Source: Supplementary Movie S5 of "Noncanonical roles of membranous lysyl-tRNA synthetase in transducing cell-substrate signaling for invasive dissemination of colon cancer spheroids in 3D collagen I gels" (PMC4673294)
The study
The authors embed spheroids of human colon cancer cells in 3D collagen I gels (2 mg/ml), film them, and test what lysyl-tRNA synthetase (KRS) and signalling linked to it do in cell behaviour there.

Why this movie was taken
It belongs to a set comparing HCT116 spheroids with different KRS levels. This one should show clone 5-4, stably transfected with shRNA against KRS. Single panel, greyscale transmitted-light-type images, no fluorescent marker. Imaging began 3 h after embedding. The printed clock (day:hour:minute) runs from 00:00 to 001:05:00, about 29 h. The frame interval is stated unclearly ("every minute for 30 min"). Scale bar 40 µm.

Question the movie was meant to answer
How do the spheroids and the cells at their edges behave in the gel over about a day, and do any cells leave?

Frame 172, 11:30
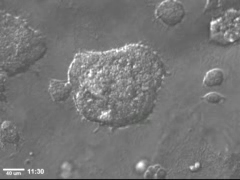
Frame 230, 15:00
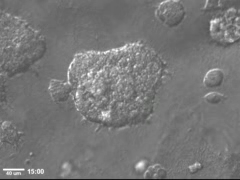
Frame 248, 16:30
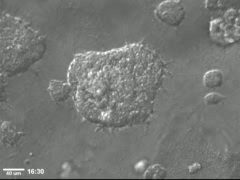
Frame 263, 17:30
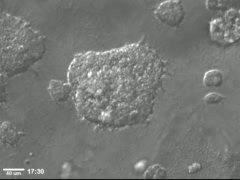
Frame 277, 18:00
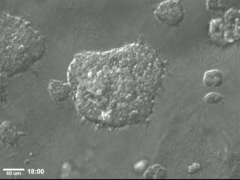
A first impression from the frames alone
Thick protrusions persist for many hours at fixed sites without becoming leading cells. Seen: one process is present from about 07-08 h to late in the movie, shortens and thickens, then lengthens again around 22:00, and a stout companion grows beside it at about 21:30-22:00. The rim does not advance. Established knowledge: filopodia commonly turn over far faster than this, while adhesion-stabilised protrusions can last longer. Inference: attachment may be uncoupled from traction or junction release, or these may be passive tethers or remodelled collagen bundles. The movie alone cannot link this to KRS.

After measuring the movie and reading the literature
Long-lived spike sites on a non-invading tumour spheroid
On one knockdown colon-cancer cell cluster, one edge site carries a spike in every image for about 22 hours and a second spike lasts at least 7 hours, yet no cell follows either there; long-standing spikes also occur on a cluster that does invade.

First, what could not be tested: whether one structure persists, and why. Images are about 30 minutes apart and unlabelled, so neither identity nor attachment, traction or junction release can be read from them. The comparison with parental spheroids before invasion also failed.

The film shows one HCT116 spheroid with lysyl-tRNA synthetase (KRS) knocked down, clone 5-4 by match to Fig. 1A. It holds about 60 distinct images.

At the lower rim, one site carries signal above the gel maximum in 46 of 46 images from about 07:00 to the end. Its outer part is clear at about 09:00-13:00 and 20:30-22:30, but is above background in only 20 of the 46. A companion is present in 16 of 16 images from about 21:30, and a further process in 22 of 22 at about 7.5-17.5 h. The rim swells 4-5 µm before the processes dominate, then shows no consistent advance, and no cell leaves that sector. The reader's sequence is right; thickening is not shown, since width stays near the resolution limit.

Several results count against a single lasting process. Short-lived spikes stood near two of the sites at 1-2.5 h, one site looks doubled at 15-20 h, and a comparison sector exceeds the background maximum in 8 of 60 images. I favour ordinary protrusions, held by collagen and remodelled at preferred places (about 55%), over pure re-formation at a hot spot (about 32%). The two can overlap.

The controls do not support a KRS-specific cause. A 2-1 knockdown spheroid has one long-occupied corner, but spikes on the 2-3 knockdown are gone by about 16 h. On a KRS-overexpressing, invading spheroid, the one spike I tracked stands about 10 h while neighbours leave, before material moves along it. These examples were picked by eye in 2 of 5 movies. What differs is eventual exit, which is the paper's own result (0/16 versus 21/22).

The paper proposes deficient adhesion signalling and contractile force. In what I read it does not describe these spikes, although its Fig. 4A shows spiky U0126-treated spheroids with 0/24 disseminating. I did not open Fig. 5, with its rescue spheroids. The nearest paper opened, PMC10605924, describes dynamic spheroid protrusions that precede cell exit and pull collagen. Only the timing on a non-exiting knockdown rim is left as new: one spheroid, modest interest. Minute-scale imaging with actin, paxillin and collagen labels and gel displacement would decide it.

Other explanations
1. Serial re-formation of shorter-lived protrusions at a hot spot, about 32%. For: earlier spikes near the A and B sites at 1-2.5 h, doubling at about 15-20 h, intermittent outer signal, self-correlation falling to about 0.6. Against: unbroken rim-adjacent signal in 46/46 images and a 9-image continuous outer trace. 30-min sampling cannot exclude it.
2. Passive collagen bundle or retraction tether, about 10%. For: straight, fixed; no collagen channel. Against: they grow out late from a rim that is not retracting.
3. Imaging artefact, about 3%. Held frames are real but 60 distinct images remain; drift below 1 px; peaks of 57 and 65 against a background maximum of 10.3. Transmitted-light shading may favour one orientation, so counts and comparison of sectors are unsafe (inference).
4. KRS loss causes the persistence: not testable with 1 spheroid; weakened by s007 and by s005.

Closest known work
Nearest opened: PMC10605924 (passages). Cancer spheroids in collagen extend protrusions 2-4 µm wide and 30-100 µm long before cell exit, extending and retracting at 21-25 µm/h, pulling collagen through integrin and myosin II. Same: protrusion before the body, in collagen. Differs: basement-membrane-wrapped cells that do invade. Left as new here: only the timing, about 22 h and 7.5 h of site occupancy on one KRS-knockdown spheroid with no exit in that sector.
PMC4673294 (source, opened): same cells; reports no dissemination and proposes the adhesion/contractility defect; no timing of processes in what I read.
PMC8394122 (passages): non-invasive breast acini bear actin spikes; matrix adhesion suggested to stabilise them.
PMC6689027 (passages): filopodia lifetime rises with myosin IIA at the base; 240 s movies of Cos-7 cells.
PMC11053316 (passages): actin nucleators in finger-like protrusions of colorectal spheroids; calls HCT116 non-invasive without TGF-beta.
PMC4643399: abstract only.

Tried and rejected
Automatic masks cut off the spheroid's right side. Polar rim kymographs sat too far out and were dominated by static gel texture, so their stripes are not evidence. Threshold-based tip lengths gave false lengths on a no-process axis. Patch correlation cannot prove identity, because static background scores higher. Thickening was not demonstrable. The perpendicular line across the KRS-WT spike missed the earlier spike seen by eye (7-10 up to frame 219; its position shifts) and was contaminated by neighbouring cells late; I use it only for frames 241-399. The parental crop contained no usable spike, so the comparison with parental cells before invasion, which the first reader asked for, was not achieved.

